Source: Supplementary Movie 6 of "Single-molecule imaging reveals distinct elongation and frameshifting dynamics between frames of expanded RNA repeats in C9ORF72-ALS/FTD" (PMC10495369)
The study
The authors image single reporter mRNAs in live human U-2 OS cells to ask how the expanded GGGGCC repeat linked to ALS/FTD is translated in its different reading frames.

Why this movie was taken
It is a control for two-color frameshift reporters. The stably expressed mRNA carries an AUG-started HA-tag array, then stop codons in all three frames, then 70 GGGGCC repeats and a SunTag array without AUG, in the GA frame. The stops block readthrough, so SunTag made on an mRNA would have to come from separate, cap-independent, repeat-associated non-AUG (RAN) initiation. Red: mRNA, tethered to the cell membrane. Magenta (HA): HA-tag peptide. Green (ST): SunTag peptide. Spots where a peptide color coincides with red are read as translation sites. Left: merge of part of a cell, with a white box; right: single channels, apparently of the boxed area. The clock runs from 00:00 to 15:00 (apparently min:s), 181 frames, so about 5 s apart. Scale bar length not known here.

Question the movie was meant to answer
Does SunTag signal appear on these mRNAs, how often and for how long, and does it coincide with HA signal?

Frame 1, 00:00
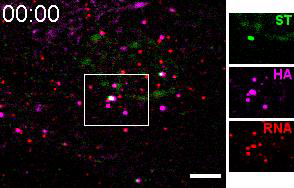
In this U-2 OS cell, ribosomes are translating single reporter mRNAs that are tethered to the cell membrane, so each can be followed in place. Ribosomes starting at the AUG build the HA-tag array, and binding proteins in the cell light up the HA epitopes as they emerge. These ribosomes should release at the three-frame stops. SunTag downstream should therefore require a ribosome to start independently at or near the GGGGCC repeats, in the GA frame. The movie asks whether and when that happens on an mRNA, and whether the same mRNA is making HA.

Canonical translation is already under way: many mRNAs carry HA, while others carry none and are probably silent or between bursts. SunTag is far rarer. In the box, one mRNA carries a compact SunTag spot together with the brightest HA signal, while nearby HA-positive mRNAs lack SunTag. Two other spots, one just beyond the box and one far below it, also seem to combine SunTag and HA. This suggests that RAN initiation can occur on an mRNA that is also translating from its AUG, although one frame cannot exclude leaky readthrough or a finished peptide lingering there. The diffuse SunTag patches lack matching mRNA spots and lie within an oval area above and partly inside the box. They are probably unbound SunTag-binding protein in and around the nucleus, not translation.

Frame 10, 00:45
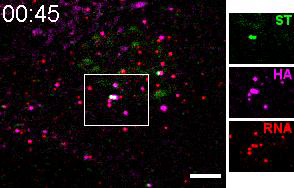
The SunTag source in the box is probably two neighbouring mRNAs, not the single mRNA I described earlier. Its SunTag signal resolves into two puncta by about 00:20, stays split through 00:40, then draws close again by 00:45. Both overlap HA and lie by separate RNA spots, so two tethered messages jostling at the membrane explain this better than one site dividing. Each may be supporting RAN initiation while ribosomes also read from its AUG, although such crowding makes it harder to assign HA to each.

SunTag also persists on the mRNA just outside the box, and the distant spot drifts with SunTag and HA together, suggesting that both peptides ride on one complex. I see no clear new SunTag-positive mRNA, and most HA-positive ones still lack it. Forty-five seconds is shorter than the minutes ribosomes usually need for such long arrays, so persistence probably reflects ongoing elongation, or a stalled or retained peptide, and need not mean fresh initiation.

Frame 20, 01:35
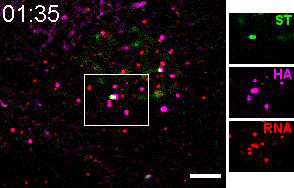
The three SunTag-positive sites keep their nascent-peptide signal, and I see no clear new RAN initiation. In the box, SunTag stays with the crowded mRNAs and HA for the whole interval. Its shape alternates between compact and elongated, tilting at 01:25, which fits two tethered mRNAs shifting against each other better than SunTag starting or ending on one of them. The site just outside the box moves slightly while keeping both peptides. The distant spot is not evident at 01:10 but is back by 01:20, so it probably left the focal plane briefly.

HA varies more: it looks weaker on the mRNAs beside the SunTag pair around 01:00 and stronger by 01:35, perhaps from changing ribosome load, although noise or motion could do this. Neighbouring HA-positive mRNAs still lack SunTag, so AUG translation alone evidently does not ensure detectable repeat translation. SunTag sits slightly to the same side of HA at all three sites, probably a channel offset rather than separate peptides.

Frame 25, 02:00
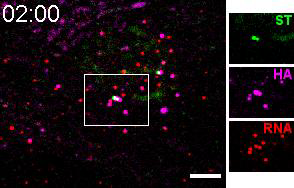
The paired source in the box now looks more clearly like two mRNAs, each being translated in both regions. SunTag lengthens into a diagonal by 01:45 and separates into two puncta at 01:55, when HA also splits. Two RNA spots lie along the same diagonal, so each message probably carries its own HA and SunTag peptides. This eases my earlier doubt about assigning HA, and the matching movement fits tethered mRNAs shifting apart better than RAN initiation starting on one of them.

The mRNA just above this pair keeps its RNA signal but shows weaker HA by 02:00, perhaps because AUG-started ribosomes are finishing without replacement, though focus or noise could do this. HA-positive neighbours still lack SunTag. The site just outside the box keeps both peptides, while the distant one drifts toward the edge of view and is gone at 02:00, so its translation need not have ended. The diffuse SunTag beside the box spreads into a streak without a matching mRNA, so I do not count it as new RAN translation.

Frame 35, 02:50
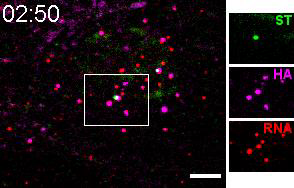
RAN translation continues at the same sites, and I see no convincing new start. In the box, the two SunTag puncta lie side by side at 02:10–02:15, then draw together into one round spot by 02:50. HA contracts with them, and the RNA spots beneath also merge, so the two tethered mRNAs have probably moved within the resolution limit. Loss of one message's peptides would also leave a single spot, so separation later would help decide.

The neighbouring mRNAs on one side of the pair likewise merge into one rounder RNA spot with stronger HA, still without SunTag: bunching can raise HA without new initiation. A HA spot appearing higher in the box by 02:50 has no clear RNA partner, so it may be released peptide.

The site outside the box keeps both peptides. The distant one briefly returns at the edge of view, confirming that its earlier disappearance was not the end of translation. Diffuse SunTag beside an upper HA-positive mRNA stays spread out, so it is probably background.

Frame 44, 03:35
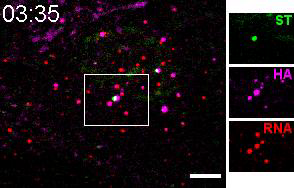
Canonical translation is winding down on some mRNAs while SunTag-positive ones keep translating or retain their peptides. On the lowest mRNA in the box, HA is strong at 02:50, weaker by 03:10 and only a trace by 03:35, yet its RNA spot stays in place. The message survives, so its AUG-started ribosomes have probably terminated at the stops and released HA without replacement. The HA-positive mRNA toward the lower left of the cell and one just below the box also keep RNA while losing HA, so this looks like individual messages switching off. Defocus is less likely, since RNA remains sharp and other sites stay bright.

SunTag in the box remains one compact spot with strong HA. The two messages have not separated again, so one may have lost SunTag, although no clear drop marks that. The site outside the box also keeps both peptides. None of the HA-losing mRNAs gains SunTag: ending AUG translation does not visibly trigger RAN initiation here.

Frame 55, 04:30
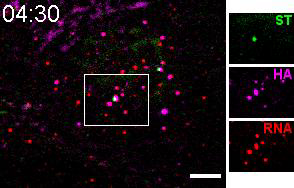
RAN translation products stay on both well-followed sites, but SunTag in the box falls by about a third between about 03:45 and 04:30 while its HA drops only about a tenth and its RNA stays clear. The site just outside the box holds its SunTag over the same time, so bleaching or a general focus change is less likely. One of the two crowded messages may have lost its repeat-translating ribosomes, or fewer may remain in total. At 04:30 RNA, HA and SunTag all lengthen in the same direction. This fits the two tethered messages shifting apart again, but they do not resolve, so which of them carries SunTag remains open.

Canonical translation on the lowest mRNA in the box stops completely and then begins again: HA is undetectable at 03:45–04:00 and faintly back by 04:20–04:30, always over the same RNA.

A compact SunTag spot also sits above the box at about 03:35–04:20. It carries HA only at first, has no mRNA spot, and is gone by 04:25. It is probably a free peptide particle, so I do not count it as RAN initiation. The strongest HA site beyond the box stays without SunTag, so even heavy AUG translation does not by itself yield detectable repeat product.

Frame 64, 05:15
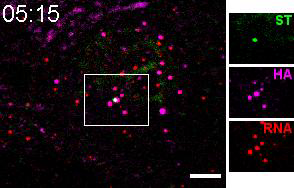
RAN translation has ended on the mRNA just outside the box while AUG translation continues on the same message. Its SunTag starts to fall at about 04:45, is at half its level by about 04:50–04:55 and is gone by 05:10–05:15, a loss spread over some 30 seconds. HA dips modestly but it and RNA stay clear. Mere defocus or mRNA loss should dim all three alike, and SunTag persists in the box, so bleaching is unlikely. The last repeat-translating ribosomes, or retained peptides, probably left without replacement after at least five minutes. The gradual loss would suit several peptides leaving in turn. The two regions can therefore switch independently. The streak of diffuse SunTag beside this site has no compact source and is probably background.

The lowest mRNA in the box continues to resume canonical translation: its HA climbs steadily and by 05:15 is close to its level at the start, over the same RNA, suggesting that AUG initiation comes in bursts. It still lacks SunTag.

In the box, SunTag is compact and steady over HA that is elongated. One of the paired messages may now carry only HA, but the channel offset leaves this unresolved.

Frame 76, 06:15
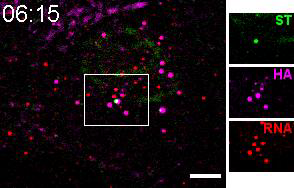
RAN translation products now track with a single mRNA in the box, because the crowded pair has come apart. From about 05:35 an RNA spot emerges beside the SunTag site and by 06:15 stands clear of it, with no SunTag and no obvious HA. SunTag and strong, now rounder HA stay together on the RNA left behind. If the departing message is the second one I described, it has lost both peptides, which could explain the SunTag dimming near 04:00. It could also be a silent mRNA that drifted in earlier.

AUG translation keeps switching message by message. HA builds on an mRNA just beside the box that showed mainly RNA at 05:15, fades on the upper mRNA in the box, and persists on the restarted lowest one.

At 06:15 the strongest HA site beyond the box shows a faint SunTag edge, on the side expected from the channel offset. This may be a new RAN start, but it must persist and brighten to count.

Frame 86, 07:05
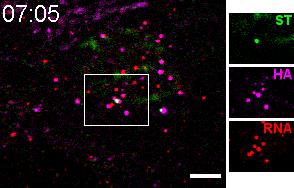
RAN translation has probably begun on the strongest HA site beyond the box. The SunTag edge I flagged at 06:15 stays through every sampled time and is a brighter, compact spot by 07:05, moving with HA and on the side expected from the channel offset. HA stays strong, so the repeat product appears to join ongoing AUG translation rather than replace it. The mRNA is hard to see under so much HA, so a SunTag peptide docking there is not excluded.

In the box, SunTag remains on its one mRNA with HA. The message that had separated from it drifts back close and gains a small HA spot from about 06:40, so its ribosomes have probably started at the AUG; that message was silent, not dead. It gains no SunTag. Beside the next HA-positive mRNA, a second RNA spot without HA separates by 07:05, probably a silent neighbour.

The diffuse SunTag patch in the upper cell has no compact source, so I do not count it as translation.

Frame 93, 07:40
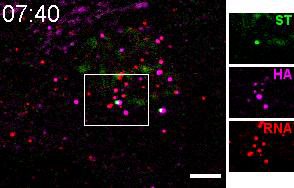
RAN translation products stay on both SunTag-positive sites, and the new site's SunTag keeps building. On the strong HA site beyond the box, SunTag continues to brighten until about 07:30, when it is nearly three times as strong as at 06:15, and holds there to 07:40, moving with HA. A finished peptide docking should add its signal in one step, so a climb lasting over a minute fits ribosomes loading and synthesising SunTag on that message better, although several peptides arriving in turn could look similar and the mRNA is still masked by HA. In the box, SunTag stays with its single HA-positive message.

AUG translation meanwhile shuts down on the neighbour beside that message: HA is clear until about 07:15, weaker by 07:20–07:30 and a trace by 07:40, while its RNA stays bright. Its last AUG-started ribosomes have probably released at the stops without replacement. HA becomes clearer on the upper mRNA in the box over the same half minute, so the messages switch independently. Neither gains SunTag.

RNA bunching at the upper edge of the box overlaps diffuse SunTag, but no compact SunTag spot forms there, so this is probably background rather than RAN initiation.

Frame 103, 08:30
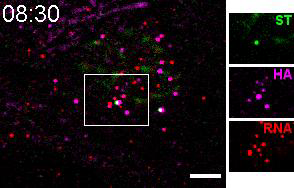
RAN translation products remain on both SunTag-positive mRNAs, with no clear loss or secure new start. On the strong HA site beyond the box, SunTag stays compact and moves with HA, more than two minutes after its first faint edge. This makes a brief docking peptide still less likely. In the box, SunTag stays with strong HA on its single message.

Canonical translation continues to switch around that message. The mRNA on its right gains HA by 08:30 over a steady RNA spot, while the small one just above loses HA but keeps RNA; probably one has started at the AUG and the other has emptied at the stops. HA also dims on the upper mRNA, but RNA weakens there too, so defocus may contribute. The RNA spot beside the SunTag site changes from a horizontal to a vertical shape with only faint HA, probably several nearly silent messages shifting.

A faint, more compact SunTag spot appears with some RNA in the upper-left diffuse patch at 08:30, but it must persist to count.

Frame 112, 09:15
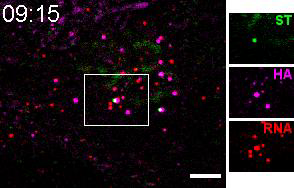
RAN translation products stay on the same two mRNAs, and the candidate in the upper-left diffuse patch does not hold up: its compact SunTag spot is gone by 08:45, so I do not count it as initiation. On the HA-rich site beyond the box, SunTag has now stayed with HA for about three minutes, which suits a nascent or retained peptide better than chance contact.

In the box, SunTag remains compact over strong HA, but the RNA beneath enlarges by 09:15 as the small silent neighbour just above seems to merge with it. This is probably tethered messages crowding together again, since neither peptide signal rises to match.

Canonical translation drops on the mRNA to the right, where HA weakens by about 08:50 and stays low, so the gain I read at 08:30 was short-lived. HA also fades on the upper mRNA by 09:15 while its RNA remains, perhaps as ribosomes finish there. The lowest mRNA keeps strong HA without SunTag, so productive AUG translation still does not predict repeat translation.

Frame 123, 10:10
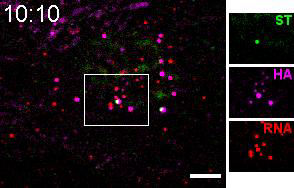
RAN translation products persist on both SunTag-positive mRNAs, with no secure start or loss. On the HA-rich site beyond the box, SunTag and HA have now stayed together at a steady level for nearly four minutes.

In the box, the enlarged RNA spot resolves from about 09:40 into the SunTag mRNA and a neighbour just above it, confirming that the earlier enlargement was crowding. SunTag stays with the lower message, while the departing one carries only faint HA. SunTag on that lower message has slipped by over a quarter since about 08:30, while its HA is almost unchanged and SunTag on the HA-rich site holds. A general bleaching would have dimmed both sites, so fewer repeat-translating ribosomes or retained peptides are probably attached, although a local focus change could contribute.

The two nearly silent messages on the other side draw into one elongated RNA spot with a trace of HA. The lowest mRNA keeps strong HA without SunTag. Diffuse SunTag fades at the top of the box while another patch gathers beside it without matching RNA, which fits mobile background protein better than a translating message.

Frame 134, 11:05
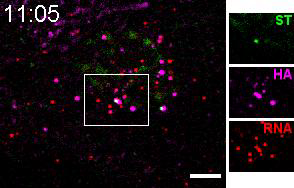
RAN translation products remain on both SunTag-positive sites, while AUG translation probably picks up on the message just above the SunTag mRNA in the box. That neighbour carried only faint HA at 10:10 but has a clear HA spot by 10:30. The two messages then crowd together, so HA looks double by 10:55 and 11:05 over a slanting chain of RNA. SunTag stays one compact spot near the neighbour's end of this chain. With the channel offset, I can no longer say securely which message holds it.

The nearly silent pair beside them separates into two RNA spots by 11:05, with only faint HA on the lower one. Another RNA spot, intermittently visible nearby since 10:30, has no clear peptide, so it is probably a mobile silent message.

On the HA-rich site beyond the box, SunTag has lasted nearly five minutes but looks smaller at 11:05; this needs to continue to count as a loss. Brighter SunTag patches in the upper cell remain diffuse and lack clear matching mRNAs.

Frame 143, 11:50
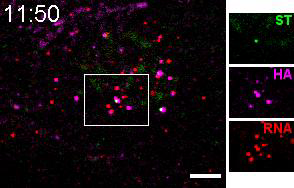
RAN translation products remain on both SunTag-positive sites, and the crowded pair in the box now shows more clearly which message holds them. SunTag sat toward the upper neighbour's end of the chain at 11:05, but by 11:35 and at 11:50 it lies over the lower HA lobe, leaving the upper lobe with HA only. One message therefore probably makes both peptides while its neighbour is read only from the AUG, although a swap in position during crowding is not excluded.

SunTag weakens at both sites. In the box it falls by over a third between about 11:10 and 11:50 while HA stays level. On the HA-rich site, the shrinkage I flagged has held: SunTag stays compact but about a fifth below its earlier level. Fewer repeat-translating ribosomes could explain each, but because both fall within the same minute, bleaching or focus in that channel may contribute. Neither is an ending.

AUG translation continues on the lowest mRNA in the box, whose HA dips slightly but stays strong as its RNA moves. HA also drops at 11:50 on the mRNA right of the pair, but only in that frame. None of these messages gains SunTag.

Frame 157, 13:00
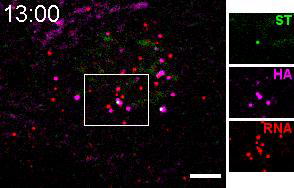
RAN translation products stay on both SunTag-positive mRNAs, with no secure new start or ending. On the HA-rich site beyond the box, SunTag has now remained compact beside HA for almost seven minutes since its first faint edge. Continued repeat translation, slow or stalled ribosomes, or a retained peptide could all explain that. In the box, SunTag is at least as bright at 13:00 as at 11:50, so the dimming I noted then was not an ending. Allowing for the channel offset, it still fits the lower message of the crowded HA pair.

AUG translation picks up on the lower of the two nearly silent messages beside that pair: its faint HA becomes a clear spot by 12:35 and persists to 13:00 without a matching RNA rise, probably as new ribosomes load. It gains no SunTag. Farther up the cell, an mRNA loses most of its HA after 12:25. SunTag gathers beside it by 12:50, but stays diffuse, so I do not count a switch to RAN translation.

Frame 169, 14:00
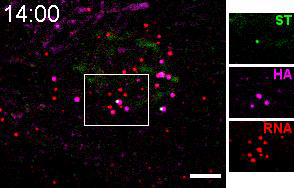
RAN translation products stay on both SunTag-positive mRNAs, with no secure start or ending. On the HA-rich site beyond the box, compact SunTag has moved with HA for nearly eight minutes. In the box, SunTag is also steady at the edge of HA expected from the channel offset. Beneath it the double HA signal tightens, lengthens again around 13:40 and is one round spot by 14:00. The two messages are probably crowding within the resolution limit, although the HA-only neighbour may instead have finished translating.

Canonical translation winds down again on the nearly silent pair's lower message. The HA it gained stays clear through about 13:40, then weakens by 14:00 over bright RNA, so this was probably a short AUG burst. The upper mRNA also loses its remaining trace of HA while keeping its RNA. The mRNA that began as the lowest in the box keeps strong HA and RNA throughout, still without SunTag, and now lies to the lower right of the SunTag message after drifting toward it. A separate RNA spot with faint HA that touched the lower edge of the box at 13:00 is gone by 13:15. It was caught in only one RNA exposure, so it was probably a passing message.

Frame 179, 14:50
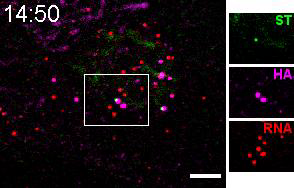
RAN translation products remain on both SunTag-positive mRNAs. Compact SunTag keeps moving with HA in the box and on the HA-rich site beyond it, now for about eight and a half minutes there. From 14:45 SunTag in the box is about a third dimmer than earlier in this interval, while the HA-rich site does not change. The drop is therefore local, perhaps a peptide leaving or a small focus shift as the crowded messages move, and is not an ending.

Canonical translation finishes on the nearly silent pair's lower message: its weakening HA is gone by about 14:15 while RNA stays, so the AUG burst has ended without SunTag appearing.

The long-followed HA-positive mRNA that began as the lowest in the box moves against the SunTag mRNA, with HA bridging them at 14:10. By 14:50 they form two HA lobes over two RNA spots, with SunTag still only on the original one. The right RNA spot grows from 14:15, probably because a small silent neighbour merged with it, although the former HA-only neighbour could have moved there. Two peptide-free RNA spots, one in the box and one left of it, vanish by 14:15, probably by leaving focus or merging.

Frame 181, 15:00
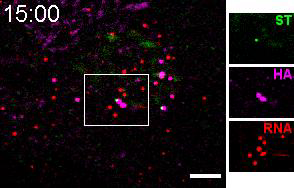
RAN translation products remain on both well-followed SunTag-positive mRNAs at the end of the movie. SunTag in the box stays at its lower level, about a quarter of what the crowded site showed at the start, so it has declined without ending. The two HA lobes draw together by 15:00 over RNA spots that stay distinguishable, and SunTag still sits only on the original message's side. The tethered neighbours are probably crowding again, with no sign of a new start. A thin RNA streak beside them appears only at 15:00 and carries no peptide spot; it could be a fast-moving untethered message or a recording artefact.

Over fifteen minutes, SunTag appeared on only a few mRNAs, always with HA, while most HA-positive messages never gained it. It lasted for minutes, throughout in the box, yet one message lost SunTag while keeping HA, and another gained it with no change in HA. This supports rare, separately controlled repeat initiation on messages also translating from their AUG. The movie alone cannot exclude rare readthrough, reinitiation after the stops, stalled ribosomes or retained peptide.

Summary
Ribosomes that start at the AUG build HA peptide and should release at the three-frame stops. SunTag should then need a separate start at or near the GGGGCC repeats. Tethering keeps most mRNAs at the membrane, so both products can be followed on each.

At 00:00 many messages carried HA, but only three sites also had compact SunTag. The boxed site, probably two crowded mRNAs at first, kept SunTag to 15:00 but fell in steps to about a quarter of its starting level: by a third around 04:00–04:30, again between 08:30 and 10:00, then after 11:10 and at 14:45. The first two falls were not shared by the other SunTag site then visible, so they are probably lost peptides rather than bleaching; bleaching or focus may add to the later ones. The site just outside the box lost SunTag over about 30 seconds, from 04:45 to 05:15, and kept HA. The distant site, a moving message, was last clear at the edge of view at about 02:30. An HA-rich site gained SunTag from about 06:10, brightened until about 07:30 while HA stayed level, and held it to the end. Meanwhile, HA rose and fell on individual messages whose RNA remained, so AUG translation switched message by message.

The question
The movie answers partly. Compact SunTag does appear, but rarely: four sites, perhaps five mRNAs, among many HA-positive messages. It lasts at least five minutes at one site, nearly nine at another and all fifteen in the box; most durations are cut off by the start or end of recording. It coincided with HA at every accepted site. One further SunTag spot, at 03:35–04:20, had no mRNA and is not counted. The gain at the HA-rich site is the only probable start, and its climb over more than a minute fits synthesis better than one docking peptide.

The paper's companion movies help. The reporter with the same stops but no repeats is described as having no SunTag on HA-positive mRNAs, and its boxed mRNAs show none in the frames I sampled, which argues against simple readthrough. The no-stop readthrough reporter is described as having both peptides on most translating mRNAs, and many of its sites do carry both, unlike here. Together these support independent initiation, but exclude neither repeat-dependent readthrough, reinitiation after the stops, nor stalled or retained peptide. Other work finds that GGGGCC repeats after a stopped first reading frame can be translated without the cap (PMC5754368), while capped repeat RNAs can use cap-dependent scanning to an upstream CUG (PMC5764992). This movie does not test the cap. Without counts across cells, frequency cannot be generalised.

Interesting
1. SunTag may persist because repeat-translating ribosomes stall. Its long stay, with few gains and stepwise dimming in the box, fits this, but so does slow re-initiation. Low to moderate confidence. Harringtonine run-off, with a no-repeat control and bleaching correction, would measure clearance; puromycin would test whether the peptide is still ribosome-bound.

2. AUG translation appears to burst. The lowest boxed mRNA lost all HA by 03:45, was dark for about 15–20 seconds, and was back near its starting level by about 05:20 over the same RNA. Other single-mRNA work also finds bursts, with longer active periods of 10–15 minutes and silent ones of 5–10 (PMC13090027). Moderate confidence, because focus and crowding also alter HA. Long three-dimensional tracking of isolated mRNAs, with initiation inhibitors, would measure on and off times and show whether SunTag starts depend on them.

3. Several boxed mRNAs stay near one another and repeatedly merge and separate; the former lowest one drifts up to the SunTag message by 14:10. They could share a membrane domain or cytoskeletal anchor, or interact through repeat RNA. Low confidence, since tethering and chance density may suffice. Comparing pair distances with randomised positions and a repeat-free reporter, then disrupting actin, would separate these explanations.

